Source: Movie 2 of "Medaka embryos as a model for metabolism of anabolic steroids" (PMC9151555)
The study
The authors add the anabolic steroid metandienone to the medium of medaka (Oryzias latipes) embryos, measure which metabolites appear in the medium by mass spectrometry, and check the embryos' development, circulation and heart beat following fish embryo toxicity test guidelines.

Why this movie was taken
It belongs to the toxicity part. It shows one live embryo in frontal view, 8 days post fertilization, exposed to 50 µM metandienone. The supplement says the exposure lasted 2 days, but the main text describes 8 days for this dose, so the duration is uncertain. Movie 1 is the frontal view of a solvent control (0.1% DMSO). Embryos were reared at 26 °C; the strain is probably d-rR.YHNI, sexes mixed, but is not stated for this movie. Single greyscale panel, apparently the stereo microscope with Rottermann contrast described in the methods; no fluorescent marker is mentioned. Frame interval and scale are not given, and about half of the frames are duplicates.

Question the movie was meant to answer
What do the heart and the blood circulation look like in an embryo exposed to this dose, and is there any movement?

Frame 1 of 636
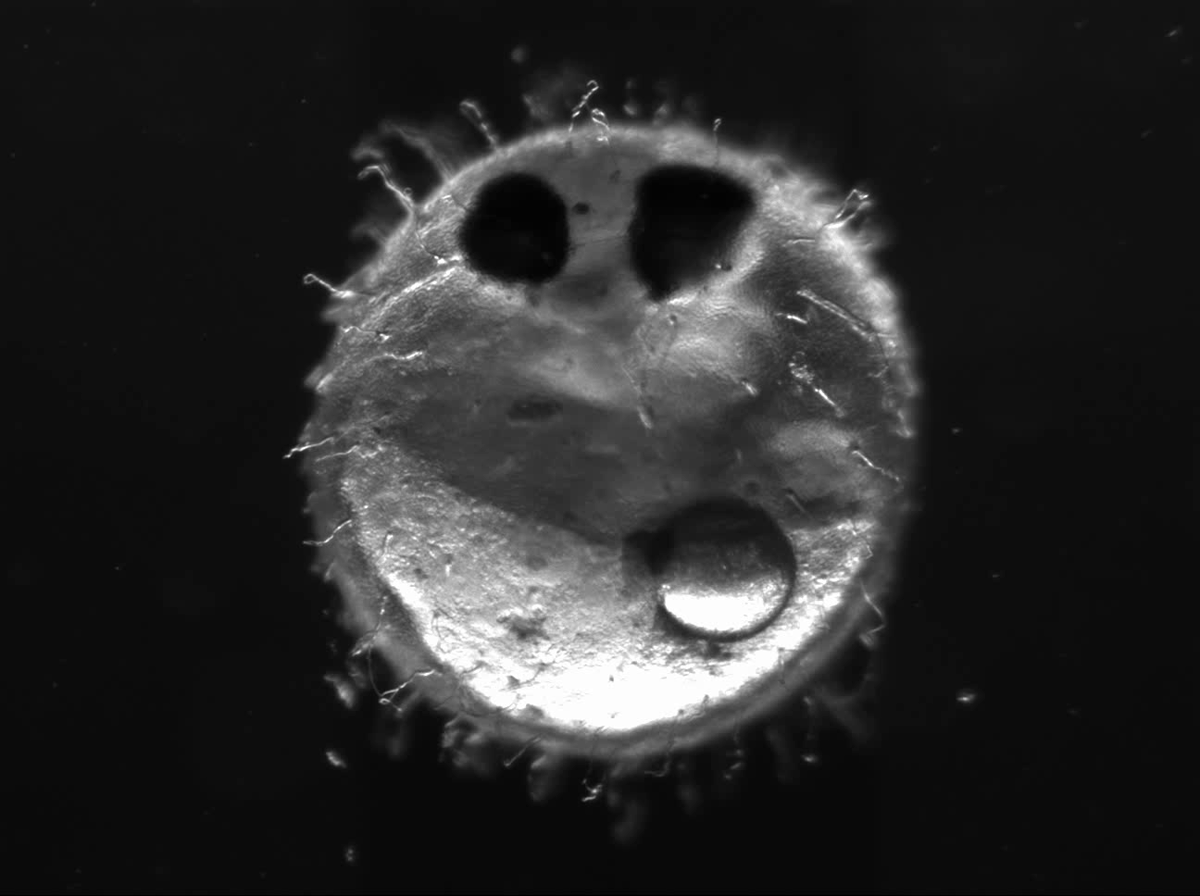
This is a medaka embryo late in development, still inside its chorion, whose villi project all around as fine threads. The retinal pigment epithelium is heavily melanised, so both eyes are opaque, as expected by 8 days. Below the head lies the yolk, which feeds the embryo, with its large oil droplet held as a single sphere.

In medaka, venous blood crosses the yolk surface in broad vessels and enters the sinus venosus. The atrium and ventricle then pump it through the bulbus arteriosus to the gill arches and body. The heart lies under the head, against the yolk, so a frontal view suits it. Metandienone is a 17α-methylated androgen that embryos can take up from the medium; the test here is whether 50 µM leaves heartbeat and flow intact.

No rounded atrium or ventricle stands out under the head, where the frontal control of the same age shows beating chambers and vessels. A narrow strand instead runs down from the head near the midline and ends in a bright tip, and it is a candidate for an unlooped, tube-like heart. The broad, dim zone between head and yolk is far wider than any in the control, so it may be an enlarged, fluid-filled pericardial space, although shading is possible. The small dark patch within it could be blood or pigment cells. One still frame cannot show contraction or flow, so viability remains to be established from motion.

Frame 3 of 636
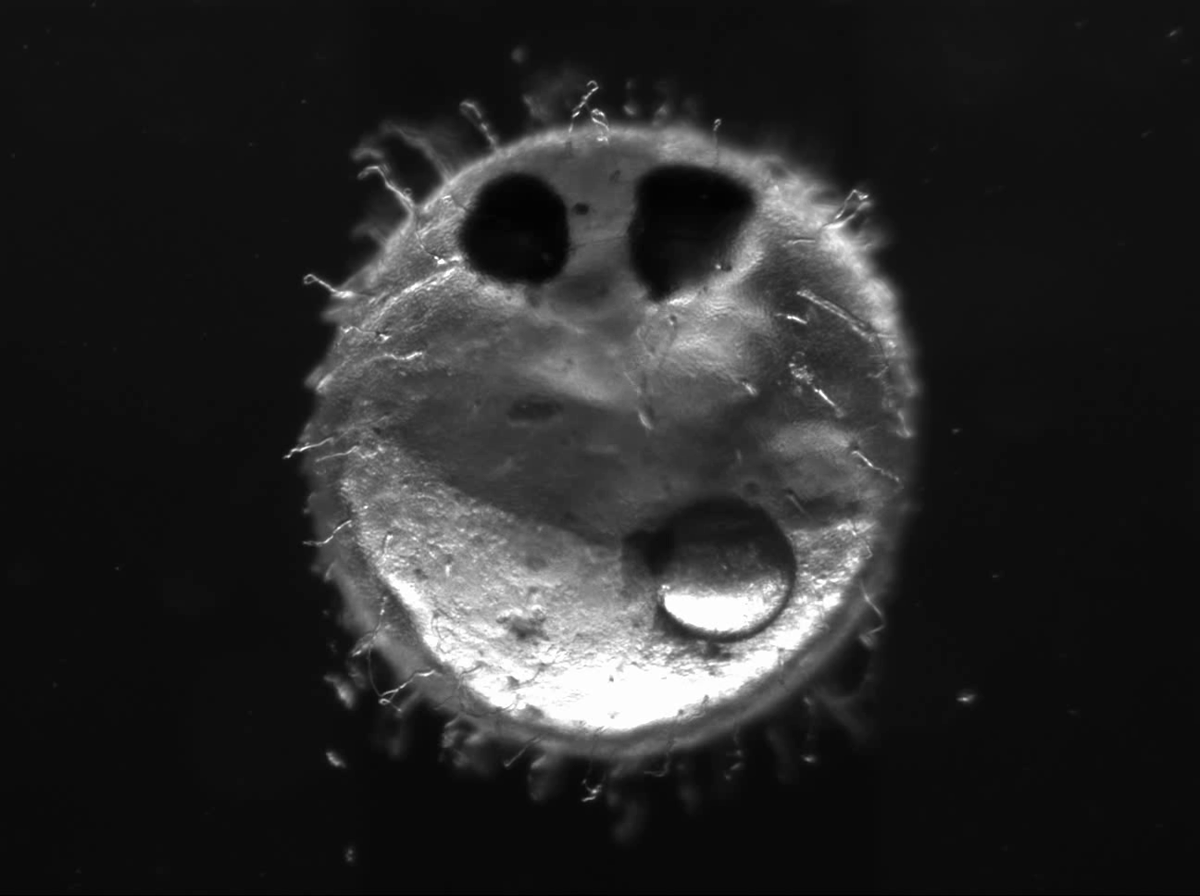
The embryo holds still over this short interval: the eyes, the oil droplet and the edge of the yolk keep their positions, so there is no visible twitch of the body or eyes. The dark patch in the dim zone also keeps its shape and place, which slightly favours pigment cells or static tissue over a contracting chamber, though two moments could fall at the same phase of a beat.

The tissue just under the head, near the midline, differs very faintly in shading. The heart could lie there, and a beating wall would alter its contrast, but the difference is too small to call a contraction. No blood cells can be followed along a vessel either. With an unknown frame interval and many duplicated frames, this stillness says nothing about cardiac arrest; a rhythmic, repeated change at one site would be needed to show a heartbeat.

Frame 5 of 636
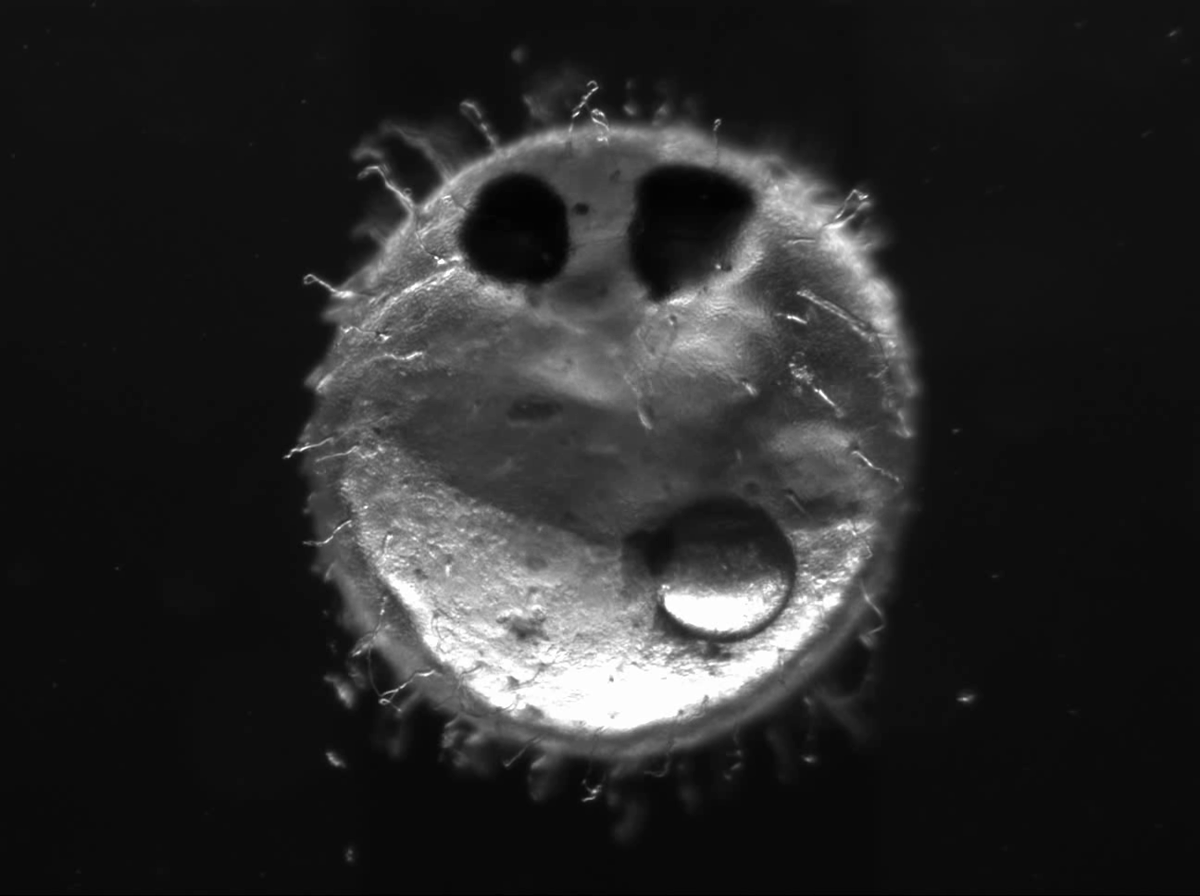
The strand under the head starts to move while the rest of the embryo stays still. Its middle part shifts against the tissue beside it, and its bright lower tip creeps toward the head, whereas the eyes, the oil droplet and the dark patch hold their places. A twitch of the body would have carried these landmarks along, so a local pull within the strand fits the start of a contraction in a tube-like heart.

The step is small, and one step in one direction does not make a rhythm, so a heartbeat is only suspected. In medaka near this age the heart beats about twice a second or faster (116–118 per minute at 26 °C, PMC3936829; about 175 per minute at 28 °C near hatching, PMC7005164), and so a contraction should soon reverse. No blood cells can be seen moving across the yolk. The dark patch's steadiness over so few frames is only weak evidence that it is pigment rather than blood.

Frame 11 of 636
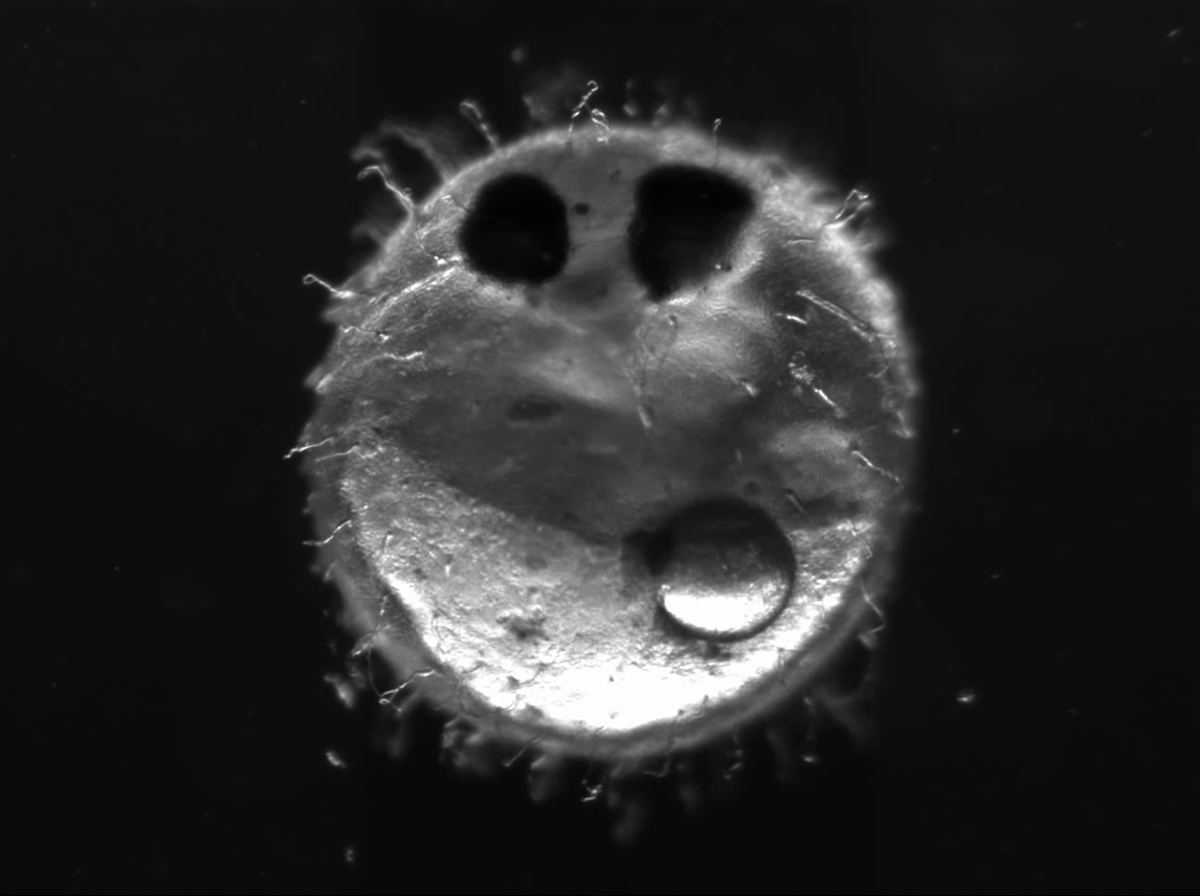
The heart contracts once during this stretch. The strand near the midline under the head draws up, its bright lower tip is pulled a short way toward the head around frames 7–9, and by frame 11 it has begun to slip back. The tip moves by only about half a percent of the egg's diameter, while the eyes, oil droplet and yolk edge stay fixed, so the pull comes from within the strand. Contracting heart muscle shortening a narrow tube would do this, and no rounded chamber is seen to fill and empty.

The pale tissue next to the strand, under the embryo's left eye, also dims briefly. It could be moved by the heart or be a separate moving part, such as a fin or gill cover. The dark patch keeps its outline and darkness, which fits pigment cells or static tissue better than a pumping chamber. No blood cells can be followed across the yolk, so the contraction is not seen to drive any flow. Whether it repeats must still be shown.

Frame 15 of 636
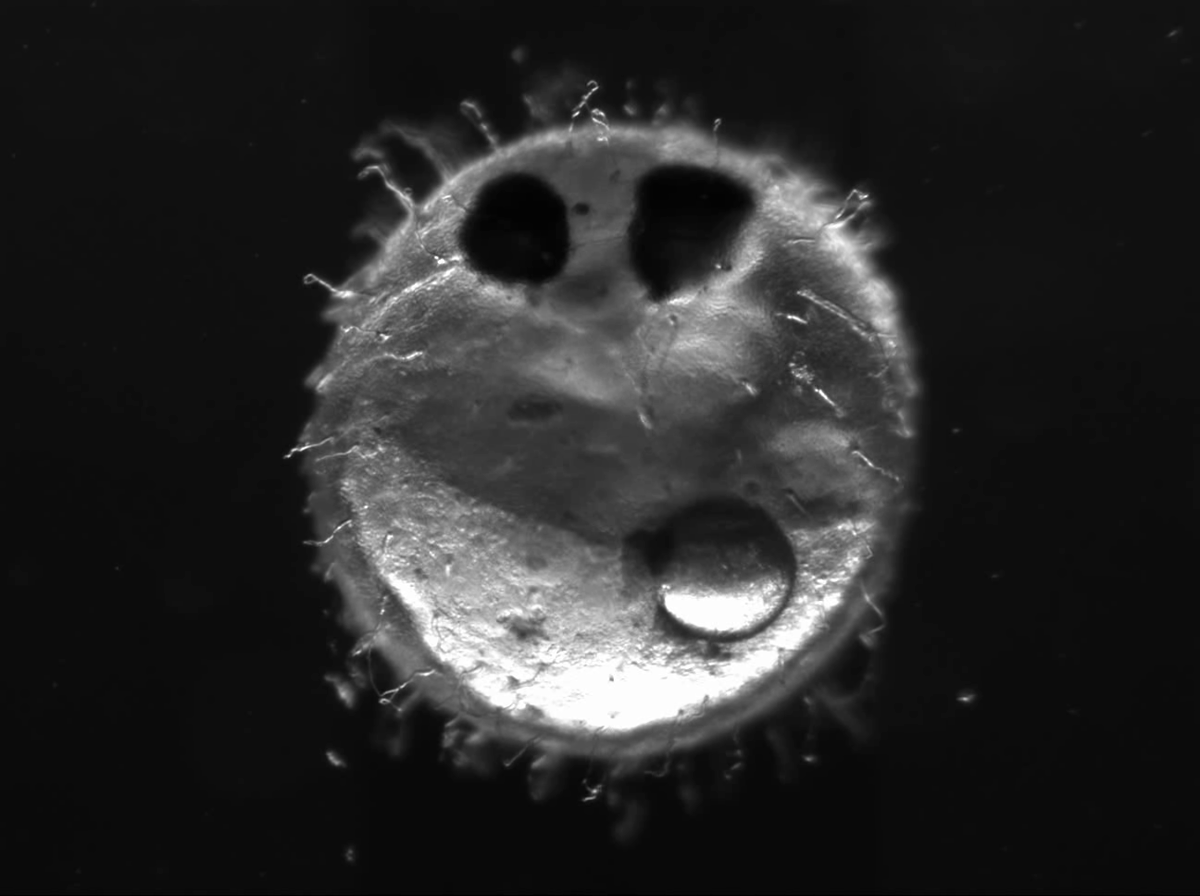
The heart relaxes. The lower tip of the strand slides back from the head toward the yolk, and the strand returns to its resting line by frames 13–15, while the eyes, oil droplet, dark patch and yolk edge hold their places. A pull followed by a release at the same site, with nothing else moving, fits contraction and relaxation of a narrow heart tube much better than a body twitch.

No separate atrium and ventricle can be seen relaxing in turn, and only the single strand moves. Across the yolk, fine speckle varies only slightly and in no consistent direction. Blood cells passing through yolk vessels would alter such texture steadily along a path, but here nothing advances along a vessel, so I would not read it as flow. One cycle has now been seen, which makes a living, contracting heart likely but does not yet show a rhythm or effective pumping.

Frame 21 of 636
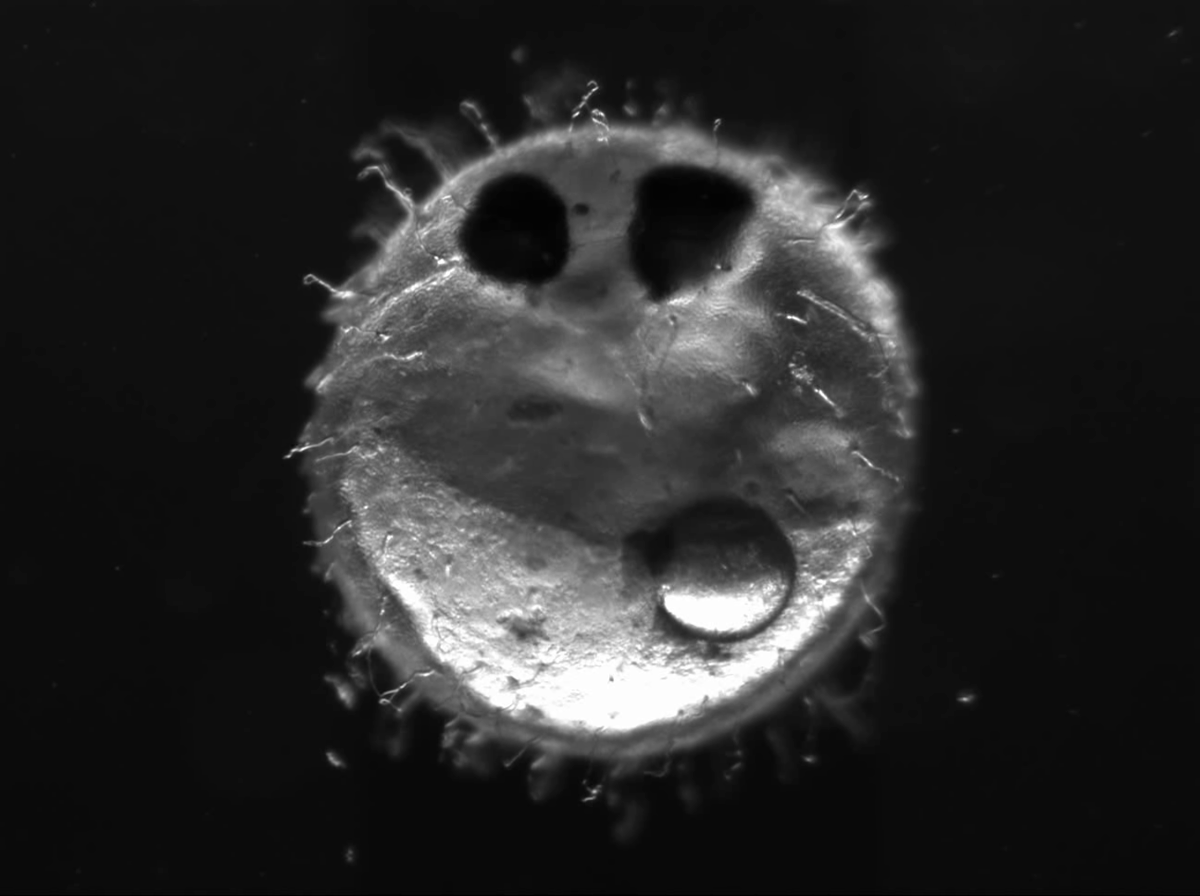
The heart rests between beats. After the contraction and release just before, the strand under the head now keeps its resting line and its tip stays at the lower position, as expected of a relaxed heart tube waiting for the next pacemaker signal. The eyes, the dark patch and the yolk edge also hold their places, and nothing advances along a vessel on the yolk.

Lack of body movement is weak evidence either way, because late medaka embryos move in brief bouts separated by rest. The heart is the stricter test, since it should beat continuously, and this stillness follows a full contraction, so it is better read as the resting part of a cycle than as arrest. A second contraction at the same site would turn one pull into a heartbeat. Even in this resting phase, when blood should be refilling the heart from the yolk, no blood cells are seen to enter it.

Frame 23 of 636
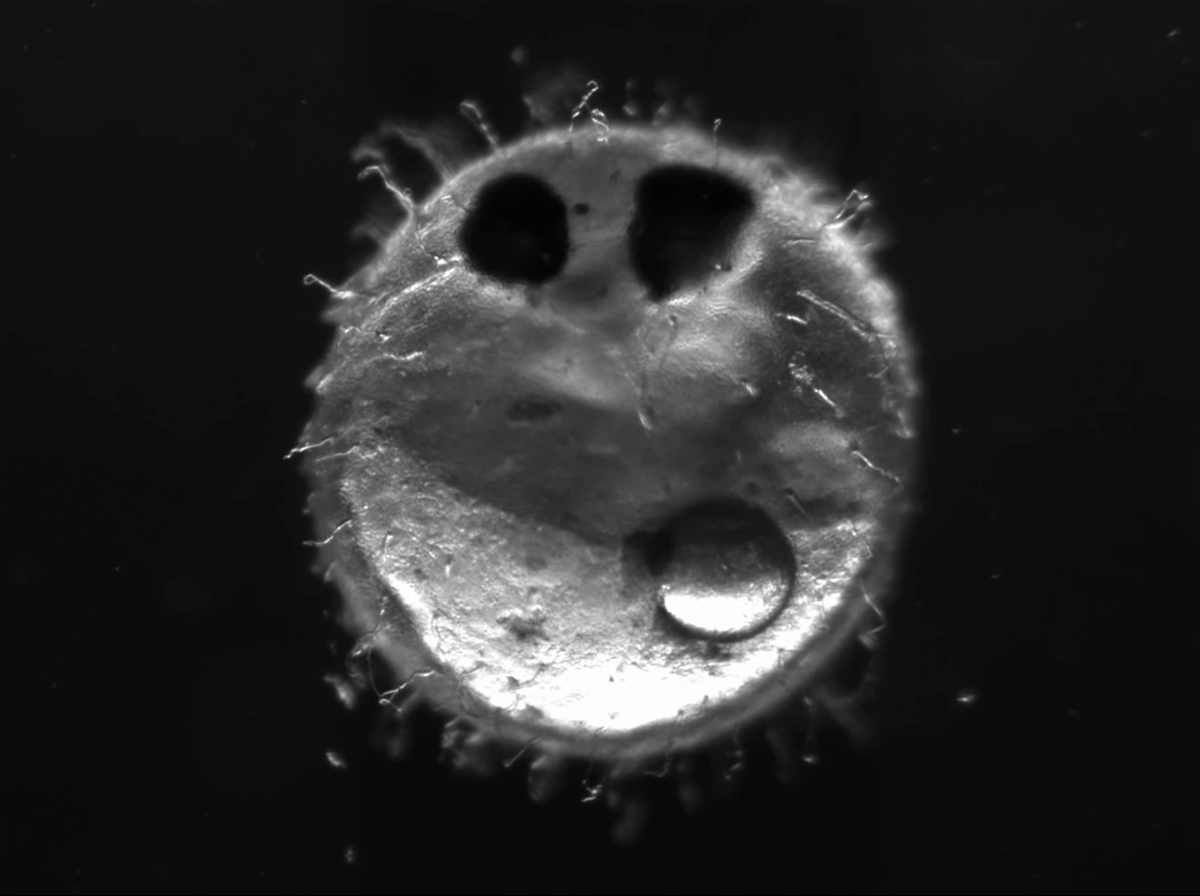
The heart is still in its resting phase over this short step. The strand under the head, the dark patch and the yolk margin all keep their shape, and no blood cells advance across the yolk. So brief a step covers only a small part of one cardiac cycle, so the pause says nothing against a working pacemaker.

The oil droplet, which belongs to the yolk, straddles the lower border of the dim zone, so part of that zone may be clear yolk in shadow. The zone is much broader than any dim area in the control, however, and the strand ends at its upper edge, so an enlarged pericardial space remains the more likely reading of the part just below the heart. The small, irregular dark spot on the brighter yolk surface is ragged and branched, like a melanophore, and it also holds still, as a pigment cell would over this interval.

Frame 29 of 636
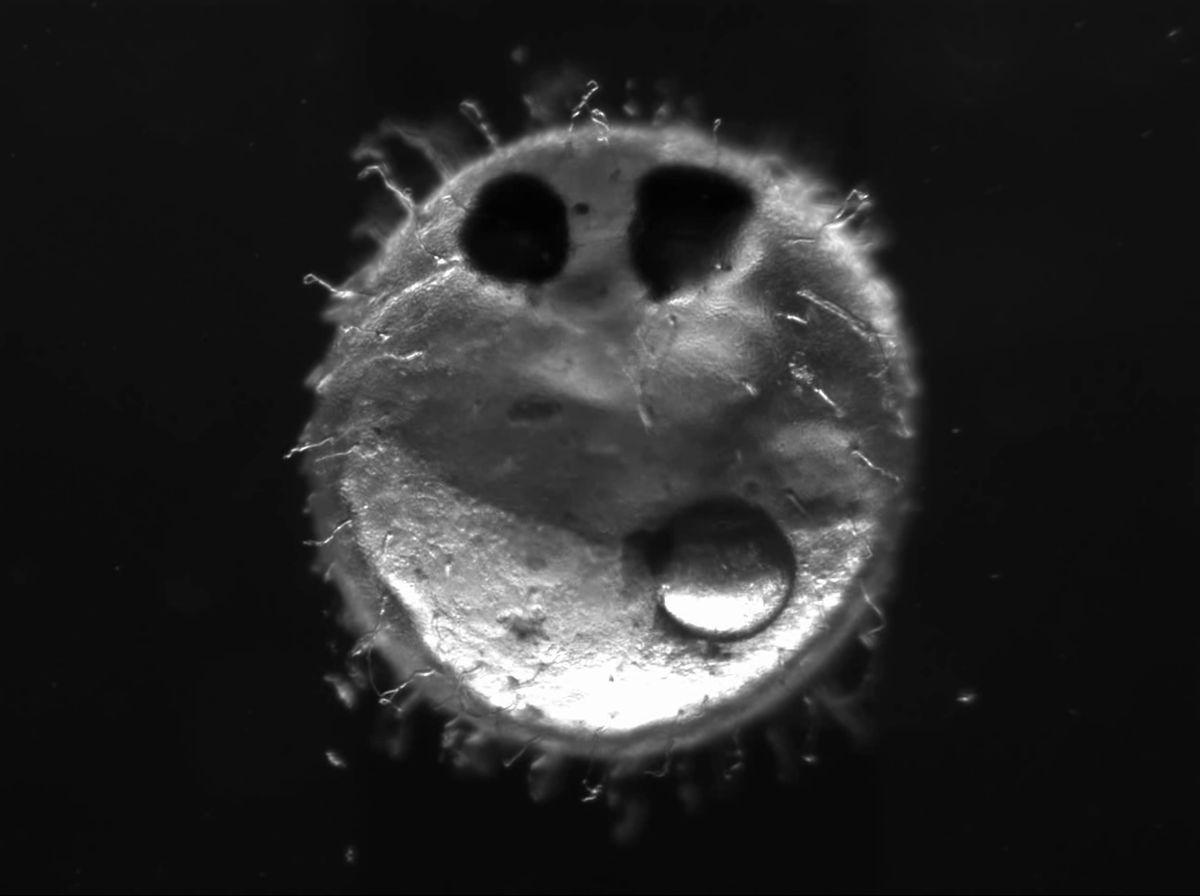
The heart contracts again. The strand under the head starts to draw up from about frame 25, and its bright tip is pulled toward the head by frames 27–29, about twenty frames after the previous contraction. The same small distance at the same site, with the eyes, oil droplet and pigment spots fixed, shows a repeated contraction, so a pacemaker is driving the muscle and this is a heartbeat.

The moving part is one narrow strand rather than two chambers that swell and empty in turn, which fits a tube-like heart that has not looped into a separate atrium and ventricle. The pale tissue beside it also dims near this time. The ragged pigment spot on the yolk and the dark patch both stay put, as melanophores or other static tissue would. Flowing blood would keep shifting the yolk texture, and none does, so the beat is not seen to move blood through yolk vessels in this plane.

